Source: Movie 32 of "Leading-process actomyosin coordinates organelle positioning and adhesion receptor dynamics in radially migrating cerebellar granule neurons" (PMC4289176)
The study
The authors culture granule neurons from postnatal day 7 mouse cerebellum, where they migrate along glial fibres, and film organelles and cell adhesions. They test the roles of myosin II and F-actin dynamics with drugs.

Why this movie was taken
It is one of a set testing two drugs on two adhesion receptors. The neurons express Cadm3-pHluorin, an adhesion molecule carrying a tag that fluoresces only at neutral pH, so the signal reports receptor at the cell surface. It is shown in greyscale, one panel. During filming, 5 µM jasplakinolide, which hyperstabilises actin filaments, is added to the bath. The paper gives 18 to 50 min of imaging before drug and 28 min after; the length of this file suggests addition near 50 min, but the first and last frames carry no drug label. Spinning-disk confocal; 39 frames, about 2 min apart on average, clock in hours:minutes:seconds. Scale bar 10 µm.

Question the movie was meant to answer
How do surface Cadm3 signal and the neuron's position behave before and after jasplakinolide is added?

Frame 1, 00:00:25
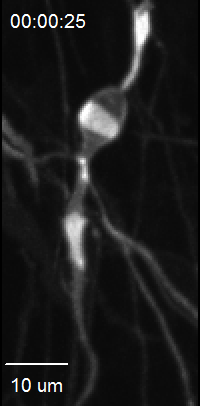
A migrating granule neuron pulls its soma forward along a glial fibre or a neighbouring neurite, gripping that substrate with adhesion receptors while actin and myosin II generate force, largely in the leading process in earlier work on these cells. Cadm3 is an immunoglobulin-family receptor that binds Cadm partners on adjoining cells, so it tends to collect where membranes touch. To move, the cell must make, shift and release such contacts. Jasplakinolide will test whether this needs actin filaments to turn over, since it locks them in a stabilised state.

At this pre-drug start, surface Cadm3 is strongly concentrated in a few domains. A sharp-edged band crosses the soma, about 7 µm wide, while the membrane on either side carries far less receptor. More patches lie in the narrow neck just below the soma, in a swelling some 15–20 µm along the same process, and in the process above. The straight borders of the soma band suggest contact with an unlabelled neighbour or fibre, but that partner cannot be seen. The tapered soma and the swollen lower process suggest that the lower process leads, though one frame cannot establish direction, nor whether every bright segment belongs to this neuron.

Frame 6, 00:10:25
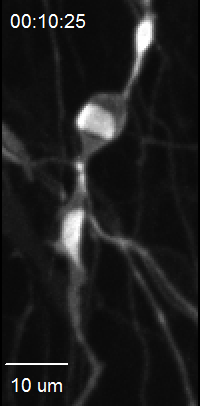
The neuron is remodelling its lower process while the soma stays nearly in place, so actin-driven protrusion goes on without a somal step. The lower, Cadm3-rich swelling becomes broader and more asymmetric. It sends out short side protrusions: by 00:04:24 one reaches a neighbouring neurite but is gone two minutes later, while another on the opposite side thickens by 00:10:25. These probably depend on actin assembly and disassembly, as expected before drug, and may test nearby surfaces.

The Cadm3 domains persist as the cell changes shape. The soma band keeps its sharp lower boundary, but its upper edge changes from straight to irregular, then rounded, so the contact is probably being reshaped rather than dissolved. The proximal edge of the swelling lies about 1 µm closer to the soma. Above, the process thins and straightens as its bright patch moves roughly 1 µm somaward, perhaps under tension. These small shifts do not yet confirm that the lower process leads.

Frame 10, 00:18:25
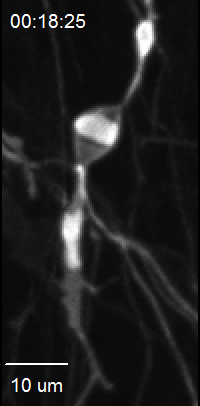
The neuron now advances toward its lower process, giving the first good evidence that this process leads. The soma's rear edge and the shoulders of its tapered front each move about 2 µm forward, mostly after 00:12:25, so the cell body shifts as a unit; its rear flattens while the front fills out. The upper process stays anchored by its Cadm3-rich patch and stretches, as expected of a trailing process. The force driving this cannot be seen; actomyosin is likely.

The leading process reorganises first: by 00:12:25 the receptor-poor stretch beyond the bright swelling widens from about 2 to more than 3 µm. From 00:16:25 this dilation extends a side branch, while the bend farther along sprouts a twig of 2–3 µm. In other migrating neurons, a dilation in the leading process swells before the soma moves (PMC3062553).

The Cadm3 domains behave differently. The soma band moves about 1 µm forward, less than the cell body, which weakens my earlier idea of contact with a stationary partner without removing it. The domain in the leading process keeps its rear edge nearly fixed while lengthening distally, so the soma closes on it slightly.

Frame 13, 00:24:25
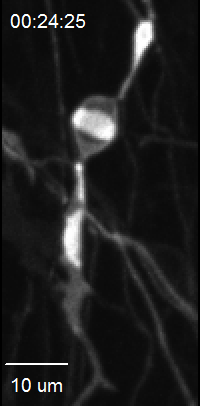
The neuron loses most of its recent advance: the soma slips back by about 1.2–1.5 µm while the Cadm3-rich swelling in the lower process holds its place, so this is recoil of the cell body, not stage drift. From 00:20:25 the flattened rear rounds into a dome and the upper process shortens, while the neck below stretches. A likely reading is that trailing tension temporarily outweighs forward pull, although lost forward contraction would look similar. My claim that the lower process leads is therefore only provisional.

The Cadm3 band travels back with the soma, by a little under 1 µm, again suggesting a domain carried, if loosely, by the cell. Its upper border straightens, and its sides are brighter than its middle, as expected if receptor-rich membrane wraps around the soma as a belt.

Actin remodelling continues farther down. The dilation replaces its thin side branch with broad spurs on both sides, and the twig at the distal bend grows slightly, so protrusion is not enough by itself to carry the soma forward.

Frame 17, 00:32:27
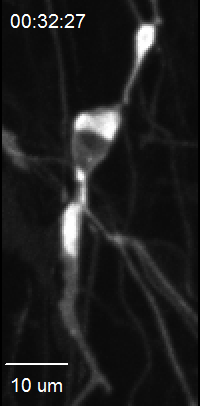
The neuron resumes its forward step. Between 00:24:25 and 00:32:27 the soma's rear advances by about 1.5 µm and its front by 2.5–3 µm, in gradual steps, so the cell body lengthens as well as moves, and the rear flattens again. The Cadm3-rich swelling below shifts roughly 1 µm back toward the soma, so the neck shortens from both ends. Such convergence fits contraction between soma and leading process, probably by actomyosin, and strengthens the view that the lower process leads. The upper process lengthens as its anchored patch yields only slightly.

The somal Cadm3 band hardly advances: the cell body slides forward beneath it, leaving the band at the rear and a larger receptor-poor zone in front. This corrects my view that the soma simply carries the band; adhesion to a fixed partner may hold it, or surface flow may offset the advance. By 00:32:27 its edges have become indented.

Farther down, the dilation withdraws its spurs and narrows, while the distal twig persists.

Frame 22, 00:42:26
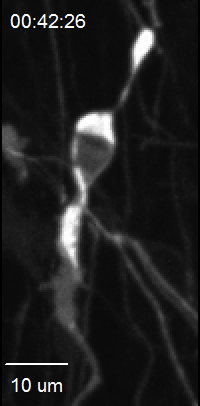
The neuron completes another forward step, probably still before drug. The front of the soma pushes about 2 µm into the neck while the rear follows by only about 0.5 µm, so the cell body lengthens. The proximal edge of the leading-process swelling barely moves, so the neck shortens mainly from the soma side. The Cadm3-rich patch in the trailing process slides roughly 1 µm somaward and stretches, so this anchor is yielding.

The somal Cadm3 band again stays nearly in place. Receptor-poor membrane behind it notches at 00:34:26–00:36:26 and then disappears, leaving the band as a rear cap. Rearward surface flow or adhesion to a fixed partner could still explain this. From 00:38:26, a fainter strip links the cap toward the neck patch, which elongates as the soma pushes past, perhaps marking one continuous contact.

Ahead, the dilation roughly doubles in width and regrows spurs, while the distal twig disappears by 00:42:26. Protrusion thus continues to turn over as the soma advances.

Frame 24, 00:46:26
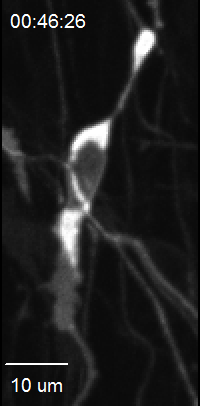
The neuron now takes its clearest forward step so far, probably still before drug. Over four minutes the front of the soma advances about 3 µm and nearly closes the visible neck. The Cadm3-rich swelling ahead barely moves, but its near end broadens. Behind, the trailing patch also holds, so the upper process lengthens and one corner of the rear is drawn into a cone while the opposite shoulder advances 2–3 µm. The soma is probably being pulled, or squeezed, forward against a tethered rear.

The Cadm3 cap now moves about 1 µm forward and curves into an arch around the rear. This weakens the idea that a fixed partner holds it; rearward surface flow earlier, then carriage once at the rear, fits better. By contrast, the neck strip stays nearly fixed as the soma slides alongside it, as expected of a stable adhesion.

A neighbouring cell loses one protrusion while lengthening another, so actin-based remodelling appears active.

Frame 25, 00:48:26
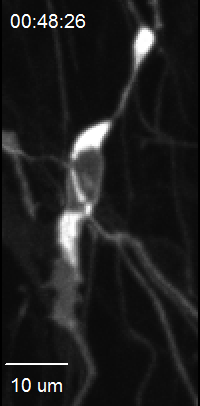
The neuron spends these two minutes shifting cell contents forward more than advancing its outline, probably still just before drug. The soma's angular rear shoulder draws in and its front half fills out from a taper to a rounder profile, while the neck node and leading-process swelling move less than 0.5 µm. This fits the nucleus being pushed or pulled into the narrowing front, although it is unlabelled.

The Cadm3 cap follows: its arm on that shoulder withdraws, its front border moves about 1 µm forward at mid-soma, and the arch becomes a wedge tapering into the trailing process. Receptor thus continues to collect at the rear, as carriage plus rearward flow would predict.

The neck strip stays put and lines up with a neighbour's thin neurite at one end and a fibre beyond the node at the other. I now suspect a crossing neurite gripped through Cadm3, rather than an extension of the cap, though overlapping membranes could also brighten it.

The neighbour's protrusion grows by about 3 µm, so actin probably still turns over.

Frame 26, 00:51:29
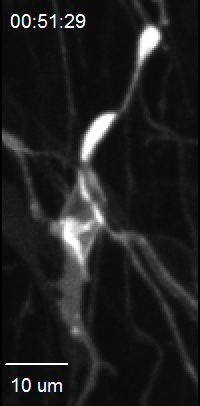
The neuron squeezes its cell body past the neck in its largest shape change so far. After discounting about 1 µm of sideways field shift, its widest receptor-poor part has moved several micrometres forward, from behind the neck node to against the leading swelling. The old rear has narrowed to a waist, probably after the unlabelled nucleus moved forward.

The Cadm3 cap does not follow: it draws out into a spindle in the trailing process, almost cut off from the soma, and its far end slips about 1 µm rearward. My carriage-at-the-rear idea therefore fails for this step; receptor-rich membrane can be left behind. Another Cadm3-labelled neuron in this study, filmed without drug, also leaves a bright rear domain in its trailing process, so the separation need not be a drug effect. Ahead, the compact Cadm3 swelling opens into branching bands around the front, while the neck strip and node shift forward 1–2 µm, like a gripped neurite being pushed.

The neighbour's protrusion now nearly meets a new bulge on the swelling. The clock runs three minutes here rather than the usual two, and the field jumps, so jasplakinolide was probably added in this interval. The step may precede it, and bath disturbance could contribute, so I would not credit the drug yet.

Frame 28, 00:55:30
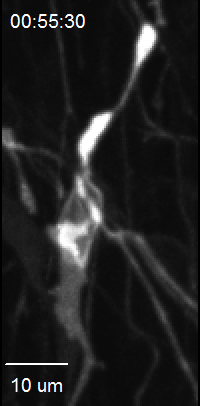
The neuron slows after its large step but does not stop. Allowing for a field shift of about 0.5 µm against the direction of travel, the receptor-poor cell body draws its tapered rear in and pushes the near edge of the leading Cadm3 domain forward, each by about 1 µm in four minutes. There is no recoil. The Cadm3 spindle remains in the trailing process, its soma-facing end drawn into a longer tail, so receptor left behind is not quickly recovered. The leading bands and the neck strip keep their brightness and arrangement, so surface Cadm3 contacts outlast the step.

The neighbour's protrusion, which was growing before, now reverses. It pulls back about 2 µm and thickens into a blunt club, ending its near-contact with the bulge on the leading swelling. Ahead, the dilation keeps its width but loses the bright spot at its tip, and the distal twig shortens.

Drug has probably been added by now. Slowing with withdrawing protrusions in two cells fits blocked actin turnover, but this neuron paused before and its neighbour had already withdrawn a protrusion, so only persistence would be convincing.

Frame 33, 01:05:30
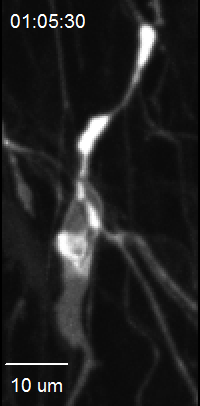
The neuron creeps rather than steps. Over ten minutes the rear of the receptor-poor cell body and the leading Cadm3 domain each move forward by about 1 µm, roughly 0.1 µm per minute, whereas before drug the soma's rear and front advanced at about 0.2 and 0.35 µm per minute from 00:24:25 to 00:48:26. The neck strip stays fixed as the cell slides past it, as a pinned contact would. The trailing Cadm3 spindle also stays put and shortens slightly, while its link to the soma stretches into a thin, straight thread. Behind the spindle, the trailing process thickens and bows a little as Cadm3 from its patch spreads about 2 µm somaward. Tension therefore seems to be held at the spindle, which may itself grip a partner.

The leading process becomes smooth. The bulge beside the Cadm3 domain shrinks and the dilation loses its side spurs, with none regrowing by 01:05:30, and fibres across the field change far less between images. Such a field-wide quietening fits jasplakinolide, which depletes leading-edge assembly in growth cones (PMC3281045), better than one neuron's pause. A JAM-C-labelled neuron given the same drug also loses its side protrusions.

Surface Cadm3 still rearranges: from 01:01:30 to 01:03:32 the gap between the leading bands fills, leaving a rounded cup. Receptor-rich membrane therefore probably remains mobile, or the cell surface relaxes beneath it.

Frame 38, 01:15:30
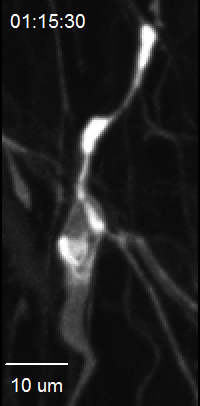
The neuron creeps more slowly still, and no somal step has followed the large shift at 00:51:29. The leading Cadm3 domain gains only 0.6–0.9 µm in ten minutes and the cell body's rear about 1 µm; the field itself barely shifts, so this residual motion is real. About 24 minutes without a step exceeds any earlier pause here, but an undrugged Cadm3-labelled neuron in this study made no net advance for over 40 minutes while its protrusions kept changing. The stronger sign of jasplakinolide is therefore that protrusion has stopped too.

Protrusions still shrink without replacement: the spur at the distal bend is lost, the dilation narrows slightly, and the neighbour's club withdraws about another 1 µm. Fibres elsewhere in the field also remain almost static. Retraction therefore probably outlasts new growth, as happens in growth cones given this drug, where myosin II goes on contracting after assembly fails (PMC3281045).

Surface Cadm3 stays bright in the trailing spindle, neck strip and leading cup, with only a slight overall dimming that bleaching could explain. The cup stops filling: its centre becomes patchier, with small receptor-poor spots, while the strip's forward end thickens and the node behind it dims. Local rearrangement thus continues without visible wholesale loss of surface receptor. The spindle bends as its soma-facing end shifts sideways, still tethered by the thread.

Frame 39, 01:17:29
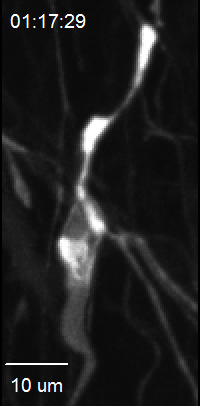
The neuron ends the movie without another step, about 26 minutes after its last one. The cell body stays wedged between the neck strip and the leading Cadm3 domain, which shifts by a few tenths of a micrometre at most. Since 00:55:30 it has crept forward only about 2 µm, at an ever slower pace, so the cell is slowed rather than frozen. Neither the leading dilation nor the neighbour's club regrows protrusions. Before drug, this cell stepped, recoiled and stepped again over similar spans, so a block of actin turnover by jasplakinolide remains the likeliest explanation, though photodamage or a natural stop cannot be excluded.

Surface Cadm3 stays bright in the trailing spindle, neck strip and leading cup, and its pattern hardly changes in these two minutes. The cup keeps its patchy, receptor-poor spots, and the node behind the strip stays dimmer than just after the large step. Near-halted movement therefore accompanies retained surface receptor, as if contacts persist when stabilised actin can barely drive the soma or remodel them; this signal cannot show whether those contacts are stronger.

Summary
A migrating granule neuron grips its surroundings through adhesion receptors while actomyosin, not visible here, probably moves the soma. Surface Cadm3 lies in a few dense domains: a somal band, the trailing process, the neck and the leading-process swelling.

From 00:00:25 to 00:46:26 the neuron moves haltingly toward its lower process. It steps about 2 µm forward by 00:18:25, recoils by 00:24:25, then advances again, while the leading dilation makes and withdraws spurs. The somal Cadm3 band lags and becomes a rear cap. By 00:51:29 the receptor-poor cell body has apparently squeezed several micrometres past the neck, leaving the cap as a spindle in the trailing process.

The neuron then slows to a creep that decays until 01:17:29: about 1 µm by 00:55:30, then only some 2 µm in 22 minutes. Its leading process smooths, its neighbour's protrusion shrinks without regrowing, and fibres across the field become nearly static. Surface Cadm3 stays bright; the leading domain rounds into a cup, and receptor spreads down the trailing process. Blocked actin turnover is the likeliest cause.

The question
The movie answers partly. Before drug, the neuron advances in steps and its Cadm3 domains reshape, lag and slide (00:00:25, 00:24:25, 00:46:26). The one three-minute gap in the clock and a field jump place the addition between 00:48:26 and 00:51:29. Afterwards the neuron makes no further somal step for about 26 minutes, creeping at roughly 0.1 µm per minute, against about 0.2 (rear) to 0.35 (front) over the 24 minutes before. Surface Cadm3 persists in the spindle, neck strip and leading domain with modest rearrangement (00:55:30, 01:17:29). Movement and remodelling are slowed, not abolished.

Attribution to jasplakinolide is likely but unproven: addition is unlabelled, the largest step (00:51:29) falls in the same interval, and there is no vehicle control. An undrugged neuron in this study also went over 40 minutes without net advance, but kept protruding; here protrusion and the whole field quieten, which favours the drug, though photodamage could do the same. Soma position is inferred without a nuclear marker. About half of the spindle is saturated, so loss there could be hidden; the leading domain is mostly unsaturated and holds its total signal. Brightness does not measure adhesion strength.

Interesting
1. The cell body outruns its Cadm3 domain. The somal band becomes a cap, then a nearly detached spindle. A rear domain is also left behind by an undrugged neuron in this study, so this is probably part of normal migration. Rearward surface flow, a fixed adhesive partner or both could explain it; the spindle later holds its place while the process behind it bows, which favours a partner. The lag is clear but its cause is not. Photobleaching part of the domain, with a nuclear marker and labelled neighbours, would separate them.

2. The neck strip may be a neighbour's neurite gripped through Cadm3. It aligns with fibres on both sides, stays nearly fixed as the soma slides by, shifts 1–2 µm with the large step, then stays pinned while the cell creeps past. I am moderately sure; overlapping membranes could mimic it. Sparse two-colour labelling, cutting the neurite, or an adhesion-deficient Cadm3 would test this.

3. Receptor domains still rearrange during the slowdown: the leading cup fills at 01:01:30–01:03:32 and later turns patchy, the neck strip's forward end thickens, and the trailing patch spreads about 2 µm toward the soma. Cadm3 may remain laterally mobile when actin turnover is blocked, or membrane may relax or refold. I have low confidence in the mechanism. Photobleaching recovery with a second membrane marker, in drug and vehicle, would distinguish these.

